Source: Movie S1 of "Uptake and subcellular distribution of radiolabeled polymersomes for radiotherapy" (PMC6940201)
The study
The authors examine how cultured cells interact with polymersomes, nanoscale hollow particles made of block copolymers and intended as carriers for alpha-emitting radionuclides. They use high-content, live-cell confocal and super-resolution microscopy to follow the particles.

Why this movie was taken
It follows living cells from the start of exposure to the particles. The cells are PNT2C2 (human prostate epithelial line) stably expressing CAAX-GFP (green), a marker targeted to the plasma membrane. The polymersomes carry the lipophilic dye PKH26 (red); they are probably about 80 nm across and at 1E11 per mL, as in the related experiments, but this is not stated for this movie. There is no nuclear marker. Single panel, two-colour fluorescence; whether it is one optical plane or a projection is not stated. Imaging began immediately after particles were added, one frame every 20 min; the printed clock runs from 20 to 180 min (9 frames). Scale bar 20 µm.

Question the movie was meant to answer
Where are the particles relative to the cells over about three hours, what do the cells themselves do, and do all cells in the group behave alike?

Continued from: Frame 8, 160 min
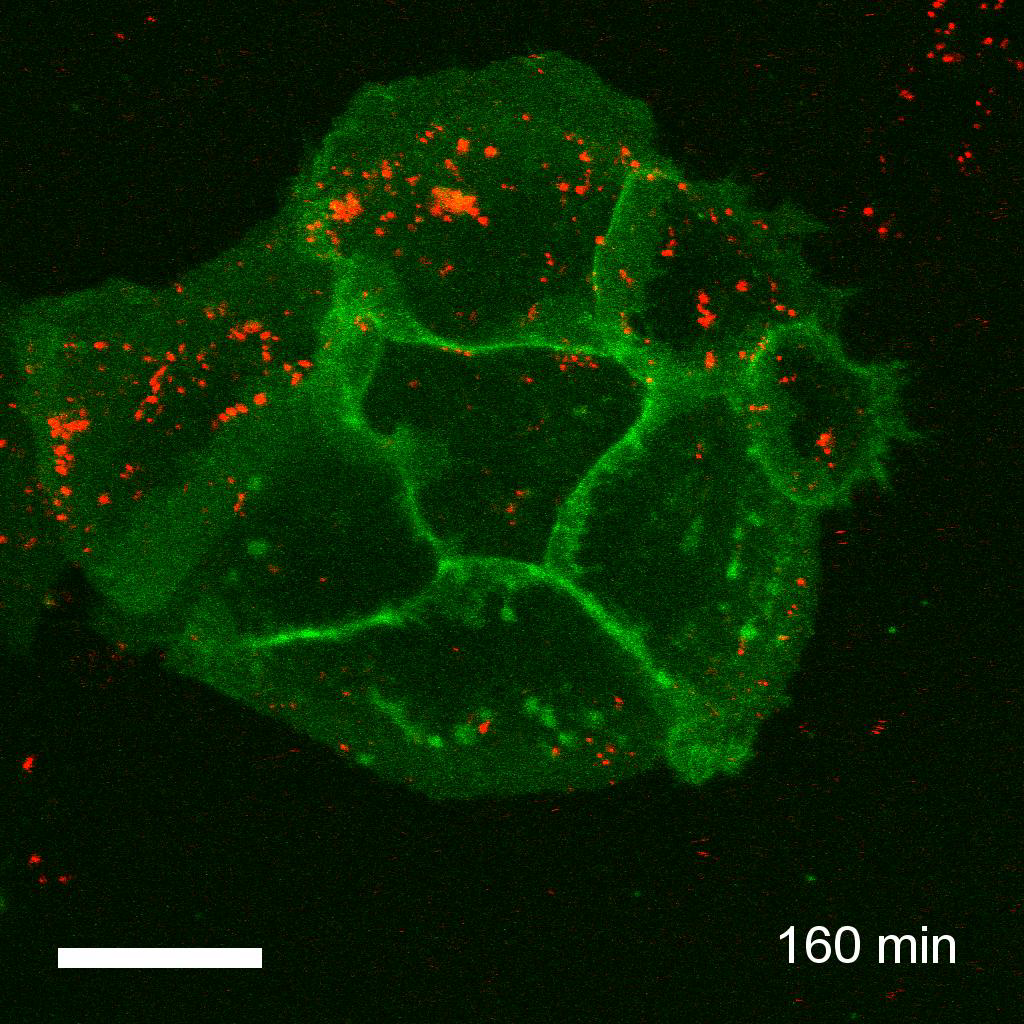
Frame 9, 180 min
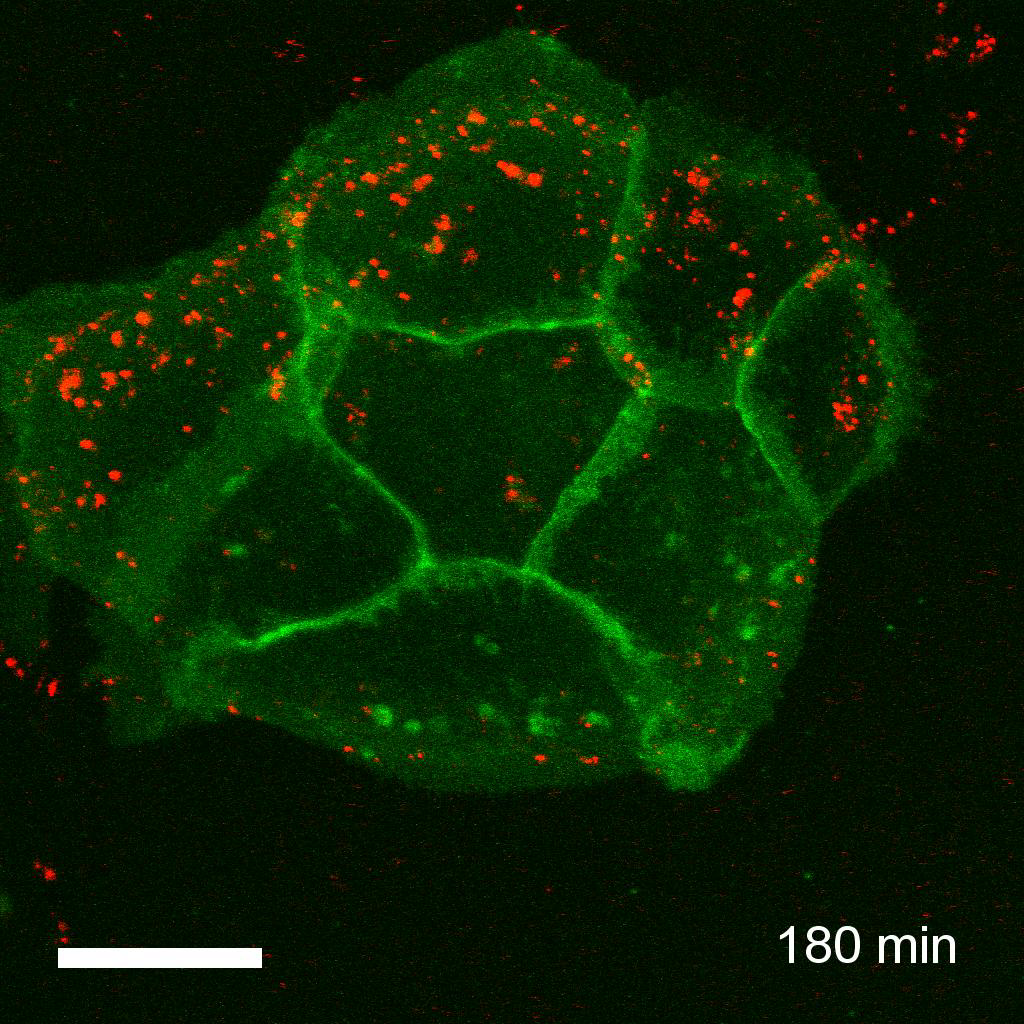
The two newcomers are completing respreading and rebuilding epithelial contacts, which strengthens the case for a second division. Their spiky margins have mostly become broader lamellae, and thin, CAAX-GFP-rich junctions now define the smaller cell against its probable sister and the right-hand cell. Eight outlines persist. The central cell has widened, and its ragged border with the lower-left neighbour has become a smooth arc, suggesting junctional tension is settling.

The larger newcomer has about doubled its PKH26 spots, while the smaller has barely changed, so the probable sisters now differ about twofold per area. Spots line their shared junction and a trail outside leads to where they meet the free edge, so local surface capture may have favoured the larger cell alongside uptake. The upper cell's largest clusters have given way to many medium spots, which fits reversible endosome clustering or movement through focus better than lasting fusion.

The central cell now holds several clusters, but it and the three other non-dividing cells remain lightly loaded, at 1–3 spots per 100 µm² against 7–15 in the presumed daughters; the lowest cell's GFP-rich bodies still largely lack PKH26. Within the island, load tracks with probable recent division after three hours. The well-loaded outside cell, with no division in view, and uneven particle supply along the free edges keep other causes open.

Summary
Prostate epithelial cells share junctions, anchor to the substrate and continually remodel and internalise membrane, which offers polymersomes a route in. At 20 min, CAAX-GFP outlined six cells and PKH26 lay almost entirely outside. Between 40 and 60 min, two neighbouring outer cells withdrew their lamellae, leaving retraction fibres, and rounded or shrank. The first had probably divided by 80 min, when about fifteen PKH26 spots lay in its two halves and along the strip joining them. These respread by 100 min, carrying dozens of spots, while the second retracting cell was lost from view. It probably divided above the focal plane: spots gathered over its site at 120–140 min, a faint lamella projected there at 140 min, and two extra cells appeared at 160 min and formed junctions by 180 min, bringing the count to eight. From 100 min, PKH26 clusters formed, moved and broke up around membrane-poor interiors, as expected of endosomal traffic. The central cell stretched and its junctions straightened as its neighbours moved. The four cells that stayed spread gained few particles. Neither cleavage was seen directly, so both divisions are inferred.

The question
The movie answers this partly. Particles were mostly outside at 20–40 min, began to coincide with cells at 60 min, and accumulated strongly from 100 min. Their position over cytoplasm at 100–180 min favours endosomal uptake, but without a z-series, surface label or endosomal marker some could be attached outside. The cells retracted, probably divided twice, respread and rebuilt contacts (40–180 min). They clearly did not behave alike: at 180 min the four presumed daughters held about four-fifths of the island's PKH26 spots, at 7–15 per 100 µm², while the central, right-hand, lowest and lower-left cells held 1–3. A partly visible cell outside the island was also well loaded by 140 min without a division in view. The movie shows these differences clearly, but not their cause.

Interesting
1. Within the island, high load follows probable division. In other cells, clathrin-mediated endocytosis stops early in mitosis and resumes in late anaphase (PMC3924242), so recovery or membrane spreading could increase capture. Local supply is a rival: outside particles grew denser near the upper-right free edge, while few lay by the right-hand and lowest cells, and the loaded outside cell shows that a visible division is not required. The difference is clear, the cause uncertain. Nuclear and cell-cycle reporters, z-stacks and many divisions, with dextran or transferrin uptake as controls, would test it.

2. Large CAAX-GFP-rich bodies mostly lack PKH26, as in the lowest cell at 180 min, although spots overlapped one in the upper daughter from 120 min. They may be macropinosomes or late compartments that particles reach slowly or bypass. I am moderately sure of the separation, unsure of identity. EEA1, Rab7, LAMP1 and fluid-phase dextran labelling would identify them.

3. PKH26 clusters build up outside the cells, especially from 100 to 180 min. Particles may aggregate or settle on the substrate, where spreading cells collect them. The accumulation is visible; the collection is a guess. PKH26 itself can form particles that cells take up, as found when labelling extracellular vesicles (PMC12087298), so a spot need not be a polymersome. Cell-free wells, particle sizing over time and faster imaging of lamellae would test this, with a dye-only control.

